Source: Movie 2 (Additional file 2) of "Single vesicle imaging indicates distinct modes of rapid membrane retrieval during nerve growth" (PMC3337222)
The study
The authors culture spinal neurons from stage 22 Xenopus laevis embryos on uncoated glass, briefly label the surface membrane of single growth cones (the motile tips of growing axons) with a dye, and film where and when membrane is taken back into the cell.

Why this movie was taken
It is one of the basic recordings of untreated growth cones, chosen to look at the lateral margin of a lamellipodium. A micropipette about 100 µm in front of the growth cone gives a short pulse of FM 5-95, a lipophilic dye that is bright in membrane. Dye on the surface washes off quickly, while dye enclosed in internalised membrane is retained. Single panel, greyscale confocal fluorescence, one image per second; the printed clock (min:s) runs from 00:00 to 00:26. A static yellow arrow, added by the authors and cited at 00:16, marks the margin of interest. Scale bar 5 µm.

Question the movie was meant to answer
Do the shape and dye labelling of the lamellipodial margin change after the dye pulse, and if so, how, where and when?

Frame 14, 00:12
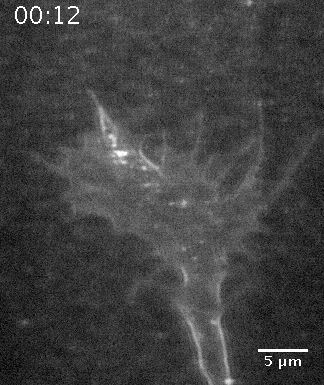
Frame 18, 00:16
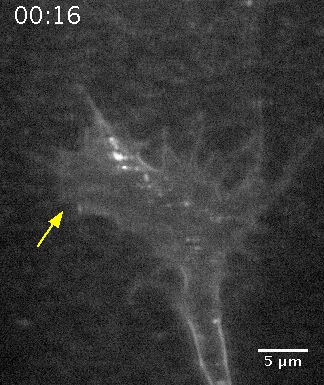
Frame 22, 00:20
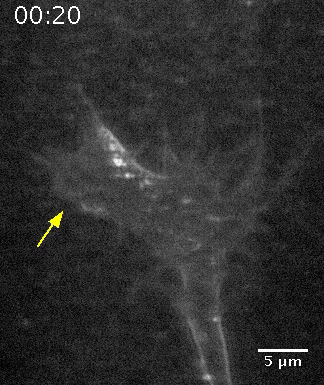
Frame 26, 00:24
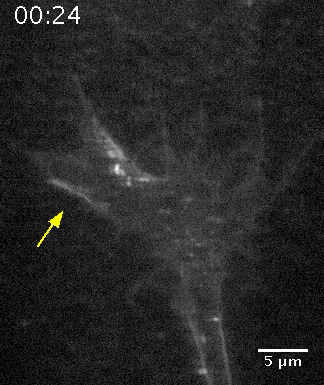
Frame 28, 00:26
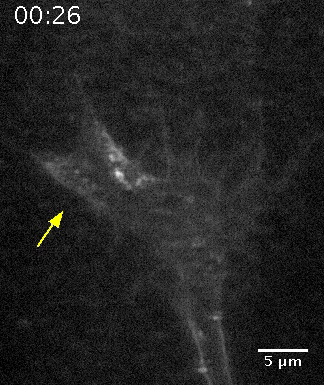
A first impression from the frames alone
A thin dye-bright lateral ridge becomes a wide, looped and spotted band within one second. Seen: the margin is a narrow continuous bright line at 00:23-00:24. At 00:25 it is a band about three times wider with an irregular, partly looped inner border. At 00:26 it is a patchy zone with faint spots just inside the edge. Dye outside is already falling, so the band is most simply pre-labelled membrane laid inward. Inference: a raised margin topples back and is divided into many small compartments rather than one large macropinosome. Direct crumpling of an open fold is not excluded, because the film ends before washout.

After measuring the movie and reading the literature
A bright growth-cone edge ridge breaks into spots
In one crawling nerve tip, a thin bright ridge of labelled membrane at the side edge spread inward and turned spotty within one to two seconds, an event the original paper already shows and reads as a burst of small vesicles, although this film does not test whether those spots are sealed.

What this film cannot show comes first. Whether the marginal spots are sealed vesicles was not tested: there is no quencher, fluid tracer or z-stack at this margin, and recording stops one second after the spots appear. There is one event in one growth cone.

The first reader's description holds. As the flared side of the growth cone retracts, its margin brightens into a thin ridge and then changes form. Averaged along about 4.6 µm, the ridge measures 0.48-0.58 µm at 00:22-00:24, 1.45 µm at 00:25 and 1.50 µm at 00:26. All four segments widen in that step. The inner border jumps inward about 1.3 µm while the outer border moves about 0.35 µm. The band has two crests rather than being solid, and local width grows only 1.5-fold. A faint inner limb appears slightly earlier on one part. Discrete peaks in the inner zone rise from none or one to five in each of the last two frames, and this survives changes of filter and threshold. Drift, repeated frames, saturation and blur do not explain it.

Ridge collapse followed by division into small compartments is the best account, partly supported. Three of five spots are found again within 0.4 µm one second later with steady contrast, while the surrounding zone dims by about a quarter; the match is borderline against chance (p = 0.054), and two spots are not re-found. In DIC, one other growth cone shows a margin rising into a ridge and leaving pits inside a thin edge. In Movie 1 a dorsal ridge changes from a line to rails with rungs and then to spots. Older dorsal spots in our cell stay bright as the surface dims, but near-saturation and a second edge moving onto them weaken that comparison. An open, crumpled fold remains possible; macrophage light-sheet work shows that closed-looking shapes can fail to seal under PI3K inhibition. Toppling is inferred from one plane.

None of this is new. Figure 3A prints these frames with arrows on the ruffle and arrowheads on the spots. The text says waves of small vesicles follow at once as marginal ridges disappear, in 15% of growth cones, and Figure 12 draws and counts the mode. What remains is a width, a two-crested profile and the statement that sealing is untested here. I considered a timing contrast with slower dorsal ridges, but withdraw it: a dorsal ridge in this same cell also changed from bars to loops within one frame.

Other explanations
1. Open fold that flattens or crumples without closing (about 25-30%): fits the two crests, dimming zone and unmatched spots; against it are three spots with steady contrast for one second. Not separable here; needs quencher, fluid tracer or longer film.
2. Tilting or passing through the confocal plane (about 5-10% as sole cause, likely contributor): fits the rise in excess before 00:25; does not by itself make five separate peaks. Needs a z-stack.
3. One large macropinosome in section (under 5%): fits the looped border at 00:25; several separate peaks at 00:26 do not fit one ring.
4. Noise, drift, blur, compression or new dye (under 3%): see checks.

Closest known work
Nearest: PMC3337222, the source (opened; figures): same movie, event and reading. Left over: only a width, a two-crested profile and an explicit statement that sealing is untested at this margin.
PMC8355319 (opened at passages): macrophage lattice light-sheet; one ruffle area often gives several macropinosomes, and under a PI3K inhibitor spherical forms can fail to seal and collapse back. Same: ruffle to several compartments, shape does not prove closure. Differs: macrophages, 3-D.
PMC11507850 (opened at passages): ruffle review; no growth-cone margin event in passages read.
PMC2966440 (abstract only): ruffles fold back to make macropinosomes over 0.2 µm; different cell type and focus.

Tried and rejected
Local column width gives only 1.5-fold. Segment widths in frame 28 unreliable. Dye conservation as a sealing test: excess rises then falls, confounded by edge-on geometry. Spot re-finding as a sealing test: borderline, one second only. Dorsal-spot retention as a positive control: confounded by near-saturation, changing peak and a second edge. Cytochalasin movie as negative control: wrong geometry. Lateral-fast versus dorsal-slow timing contrast: withdrawn, since the dorsal ridge of this cell also changed within one frame. Drift, duplicate frames and blur rejected. Searches in checks gave no other growth-cone lateral-margin report.

